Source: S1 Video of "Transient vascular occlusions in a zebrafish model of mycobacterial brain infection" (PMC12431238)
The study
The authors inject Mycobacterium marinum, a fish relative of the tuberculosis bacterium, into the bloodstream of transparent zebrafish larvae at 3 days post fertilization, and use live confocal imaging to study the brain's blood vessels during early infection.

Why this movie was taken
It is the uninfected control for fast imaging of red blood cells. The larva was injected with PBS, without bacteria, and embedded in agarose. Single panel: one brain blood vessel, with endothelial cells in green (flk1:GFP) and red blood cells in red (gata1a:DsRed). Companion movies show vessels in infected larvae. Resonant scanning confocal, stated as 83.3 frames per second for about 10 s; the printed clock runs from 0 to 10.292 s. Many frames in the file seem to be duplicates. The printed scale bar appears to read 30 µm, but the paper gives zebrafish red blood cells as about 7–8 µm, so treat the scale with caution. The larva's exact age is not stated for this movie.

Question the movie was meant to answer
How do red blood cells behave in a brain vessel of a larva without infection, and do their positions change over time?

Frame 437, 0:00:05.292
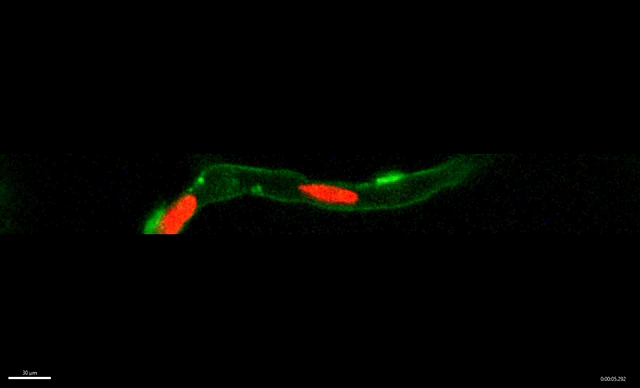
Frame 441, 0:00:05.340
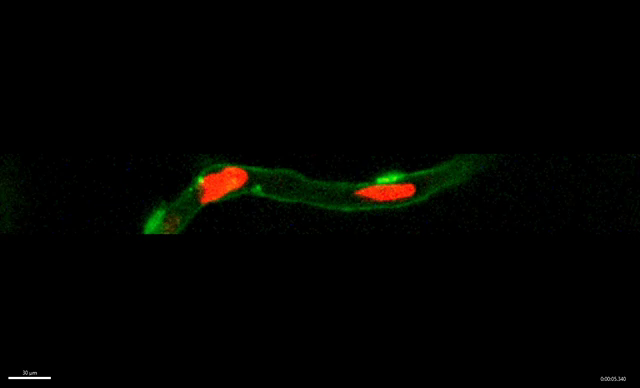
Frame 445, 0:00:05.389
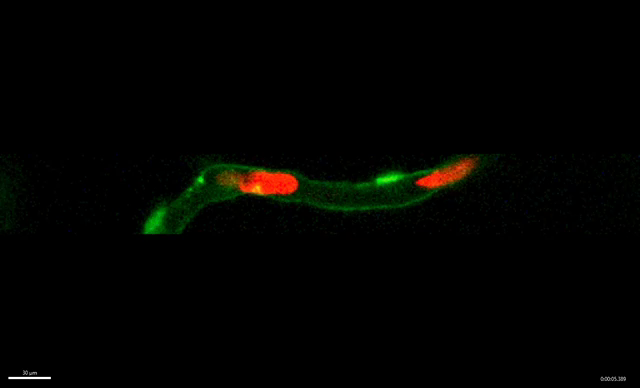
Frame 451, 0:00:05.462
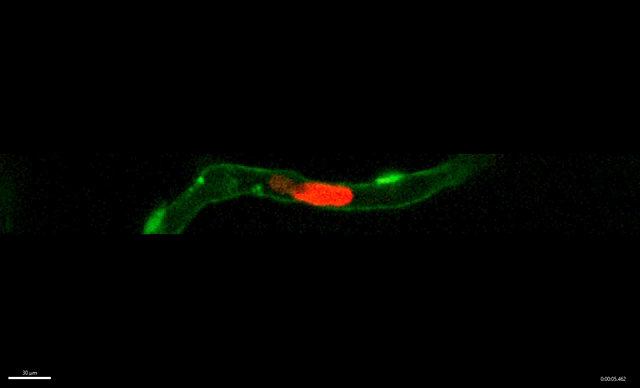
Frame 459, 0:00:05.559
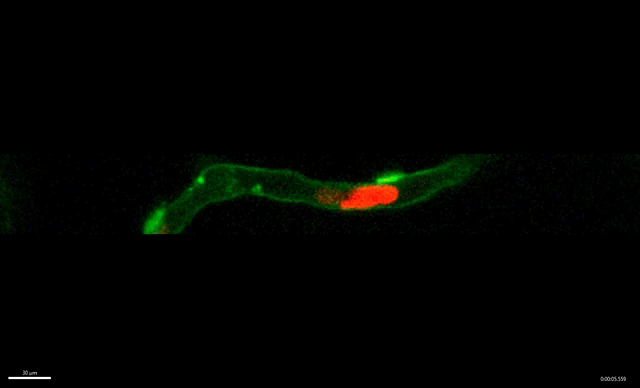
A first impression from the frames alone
A red cell is held at the bend for about 0.37 s in an uninfected vessel while other cells pass it, then rejoins the stream. The contact sheet shows a DsRed cell at the outer corner at about 5.87 s with another in the narrow limb, and a cell still at that corner at 6.17 s with a bright front and dim rear. The notes follow it through the intervening frames: at least two dimmer cells pass along the inner wall, and the held cell's DsRed reaches slightly beyond the outer wall line. It stays for about one and a half pulses and leaves on a surge. The inference is that it sat in a recess, branch mouth or low-shear corner, with brief wall contact less likely. This matters because a control vessel can show temporary retention of a cell, so a pause alone in an infected vessel would not show a bacterial effect.

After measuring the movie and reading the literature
Red cell briefly caught at side-branch mouth
In a healthy fish brain vessel, a red blood cell, very probably the same one throughout, sat partly inside the mouth of a hidden side branch for about a third of a second while two others passed, then slid back into the stream.

Not settled: there is no z-stack, flow in the side branch was not measured, and a brightness test of cell identity came out ambiguous.

The event is real, but it is one hold among roughly 43-56 passages, in one vessel of one larva. A bright red cell comes up the narrow limb and reaches the outer corner at frame 477. A red body stays there until 507-509, while two dimmer cells pass on the inner side. The hold lasts 0.34-0.36 s, about one and a half beats of a 4.36 Hz pulse; a usual passage takes about 0.05 s. Only one other corner run in the film exceeds three kept frames. Repeated frames and drift are excluded.

The corner is a junction. An out-of-focus endothelial haze lies outside the wall there, and red fills it during the hold. In 26 other frames with a bright corner the same spot stays near background, so this is not glare. A second cell supports it: a faint streak outside the wall at 767-769, red at the corner at 779 with no source in the limb, and a cell sliding out by 799. Its outside-wall signal is only just above noise. The opening thus delivered a cell inward once; counts above and below the bend do not show whether it usually feeds or drains.

Was it one cell? Signal outside the wall is continuous throughout, and no bright cell leaves downstream meanwhile. But the departing cell is about 1.3 times brighter than the arriving one. Five of six comparison cells kept their brightness through the bend; one rose as much. I put one cell at about 75% and an exchange through the branch at about 18%. What pinned the cell is untested.

The first reader's branch mouth is favoured over recess or low-shear corner. "On a surge" is half right: exit starts near the pulse trough and clears on the upstroke. The control argument is weak: in S3 cells stay put for the whole film, so a pause of a third of a second does not touch the paper's contrast.

The paper reports continuous flow in uninfected vessels and plots displacement and velocity, not dwell; Figs 1 and 2 show no such event. S2 shows no hold but no comparable junction. Lingering at bifurcations is known in hamster arterioles and microchannels, and bidirectional flow in larval zebrafish brain segments before pruning. What is left as new is the setting.

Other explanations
1. Swap: the bright limb cell went into the branch and another bright cell came out. For: exit about 1.3 times brighter, and only part of a cell in view during the hold. Against: continuous branch signal 479-507; 1 of 6 comparison cells brightened as much with no hold; it needs two unusually bright cells and opposite branch flow within 0.35 s. About 18%.
2. Low-shear corner or blind recess without a cell-carrying branch. Against: the second cell arriving from outside the wall and the GFP haze. About 4%.
3. Adhesion to endothelium. Against: swinging front and departure with no visible tether; not strictly excluded. About 2%.
4. Several limb cells in succession at the corner. Rejected: both passers are resolved separately on the inner side. About 1%.
5. Artefact (repeated frames, drift, glare). Excluded by checks. Under 1%.

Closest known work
Nearest: PMC13351919 (opened, passages): RBC lingering at bifurcations in vivo, hamster skinfold arterioles. Same: cells slow and reside at a junction before moving on. Differs: mammal, skin muscle, statistics over many cells at diverging bifurcations.
PMC11480766 (opened, passages): lingering at the apex of a microfluidic bifurcation; same behaviour, in vitro.
PMC3419171 (opened, passages): larval zebrafish midbrain vessels, low, variable and bidirectional flow before pruning; same organ, no single-cell lingering in the passages read.
PMC9680457, PMC8917159 (abstracts only): simulations.
Left as new: only the setting - one nucleated RBC in a larval zebrafish brain vessel, at a junction that also delivered a cell inward. The searches found no zebrafish report.

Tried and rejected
First difference and view calls covered a black part of the frame and were redone. Glare, drift and duplicate frames tested and rejected. Brightness as proof of identity: ambiguous, so the identity claim was lowered. Net inflow by counting cells above and below the bend: inconclusive. Exit locked to a pulse surge: only partly holds. A slow bright patch in S2 at frames 41-85 proved to be successive moving cells. The scale bar was not trusted; results are in pixels and time.

